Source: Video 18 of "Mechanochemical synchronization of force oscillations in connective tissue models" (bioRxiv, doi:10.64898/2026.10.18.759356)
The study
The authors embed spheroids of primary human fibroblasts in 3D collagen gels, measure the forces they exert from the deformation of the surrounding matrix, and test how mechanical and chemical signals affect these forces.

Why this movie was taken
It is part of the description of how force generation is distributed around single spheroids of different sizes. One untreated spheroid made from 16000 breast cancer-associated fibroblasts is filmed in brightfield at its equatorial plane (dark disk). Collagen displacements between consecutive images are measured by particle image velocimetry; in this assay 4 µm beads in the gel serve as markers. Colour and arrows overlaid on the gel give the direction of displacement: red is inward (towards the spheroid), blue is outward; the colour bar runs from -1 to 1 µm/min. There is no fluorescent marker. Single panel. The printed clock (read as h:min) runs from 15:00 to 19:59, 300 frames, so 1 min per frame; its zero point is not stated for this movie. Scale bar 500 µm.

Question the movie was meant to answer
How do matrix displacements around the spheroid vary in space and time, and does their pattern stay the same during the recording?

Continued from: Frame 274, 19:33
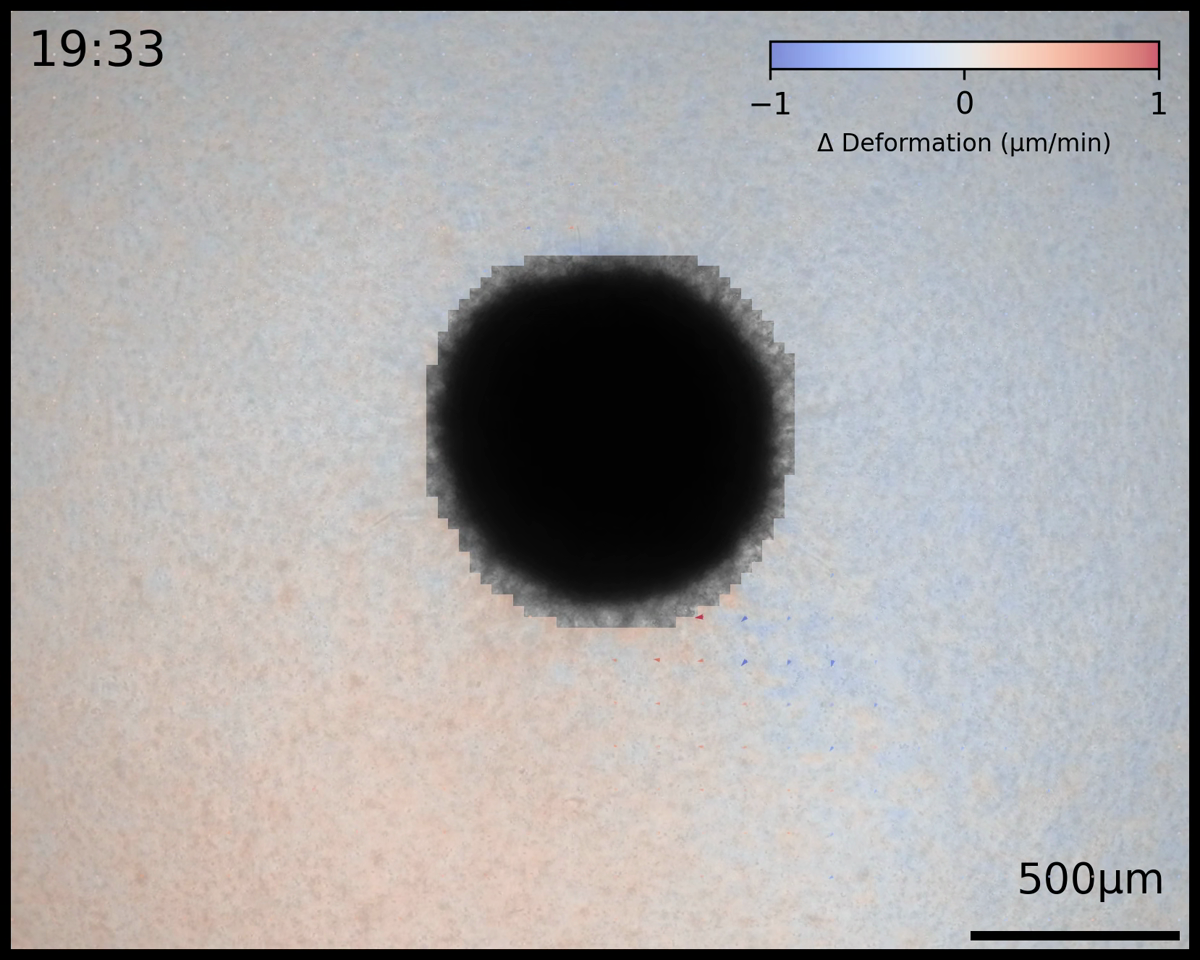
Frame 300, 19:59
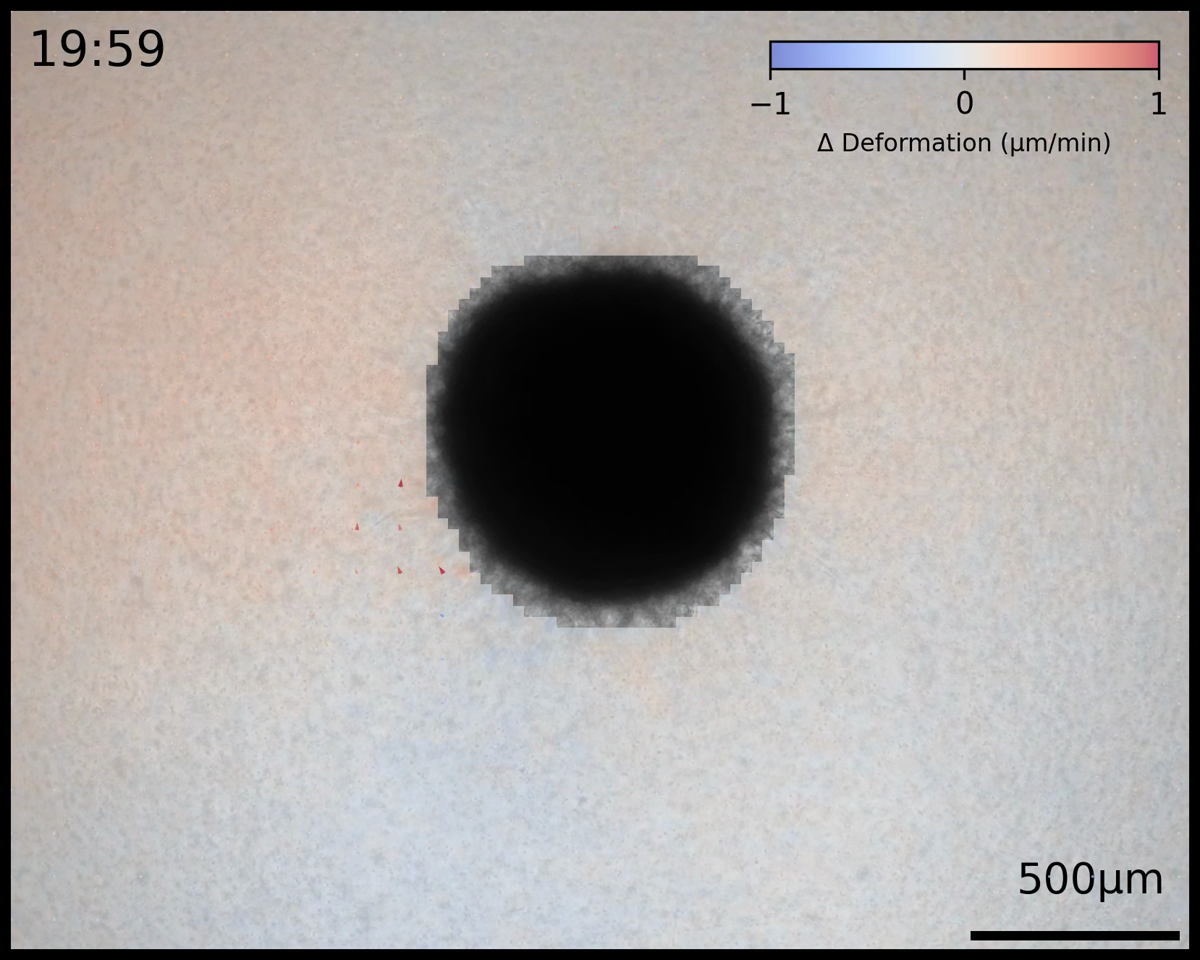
The fibroblasts keep the contraction wave circulating to the end of the recording, in the same direction and at the same pace. The inward band passes the favoured pole at 19:36, 19:45 and 19:52, the next flank at 19:38, 19:46 and 19:54, and is on the other flank again at 19:42, 19:51 and 19:59. That is a little over three circuits of about 8 minutes. What looks like an abrupt jump from one side to the other within four minutes is half a turn.

The wave is not perfectly even. It fades beyond the opposite pole around 19:49–19:50, when the gel nearly stops, and reappears strongly along the other flank at 19:51. Cells there may have been slow to recover, yet the timing of the next sectors is hardly disturbed, so the signal probably passed through them.

Mean motion stays slightly inward, about 0.05 µm/min, so the spheroid continues to load the collagen while its sectors take turns. Arrows are largest near the rim at the borders of the band, as at 19:58 and 19:59, which favours local traction over sample shift. The displacement pattern changes every minute but repeats with each circuit, and the spheroid shows no visible compaction by the end.

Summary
Fibroblasts in collagen typically grip fibres through integrins and shorten their actomyosin, loading a network that carries tension far beyond them. Here a compact spheroid about 0.8 mm across keeps its outline while the surrounding gel moves in and out. The map shows only each minute's change, so steady tension is invisible.

From 15:00 to about 18:00 the spheroid beats as a whole. Slow inward drawing of about 0.2 µm/min ends in a brief inward surge (up to 0.67 µm/min on average, at 17:19), then a fast recoil of 0.5–0.6 µm/min that decays within about five minutes. Recoils peak at 15:19, 15:39, 15:58, 16:20, 16:38, 17:00, 17:21, 17:38 and 17:56, every 17–22 minutes. Most surges start on one side, run around both flanks within 1–3 minutes and end opposite; release follows in the same order.

At 18:04 a surge travels one way only. From then on a band of inward pull, followed by outward motion, circles the spheroid clockwise as imaged, about once every 8 minutes until 19:59, and whole-field recoils cease. Motion remains inward on balance throughout.

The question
The pattern does not stay the same. In space, motion is uneven: surges move from sector to sector, as at 17:52–17:54 from one pole over both flanks to the other, and the sector reached last often recoils fastest. Outside the rim, speed falls little with distance, which strain-stiffened collagen allows (PMC7192581). In time, there are two regimes: whole-spheroid pulses roughly every 20 minutes, then a rotating wave with a period of about 8 minutes at roughly 0.3 mm/min along the surface. No sector leads throughout.

The movie answers the descriptive question clearly. Cellular force is the likely cause: surges and releases sweep around the spheroid, and in another recording spheroids on one clock beat independently, which a shared temperature or focus cycle would not allow. This is still one spheroid, without a cell-free gel, and the forces themselves are not shown.

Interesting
1. Most pulses seem to run both ways around the spheroid and die where the fronts meet. Excitable cells with a recovery period could do this (moderate confidence; one frame per minute barely resolves the faster fronts). Image calcium and displacement together every few seconds, then inhibit myosin or gap junctions.

2. Around 18:04 the two-way pulse becomes a one-way rotating wave with a shorter period. One front may have been blocked by cells that had not recovered, leaving the other to circulate (moderate confidence in the wave, low in the block). A 32000-cell spheroid in another recording makes a similar switch in the opposite sense. Trigger contraction locally, for instance by optogenetic RhoA activation, and test whether rotation can be started or stopped.

3. In the rotating regime, whole-field recoils vanish although the spheroid keeps drawing collagen inward at a similar net rate, about 0.05 µm/min. Sectors taking turns may hold the matrix under steadier tension than beating in unison (low confidence). Compare total force and fibre alignment before and after the switch in more spheroids.

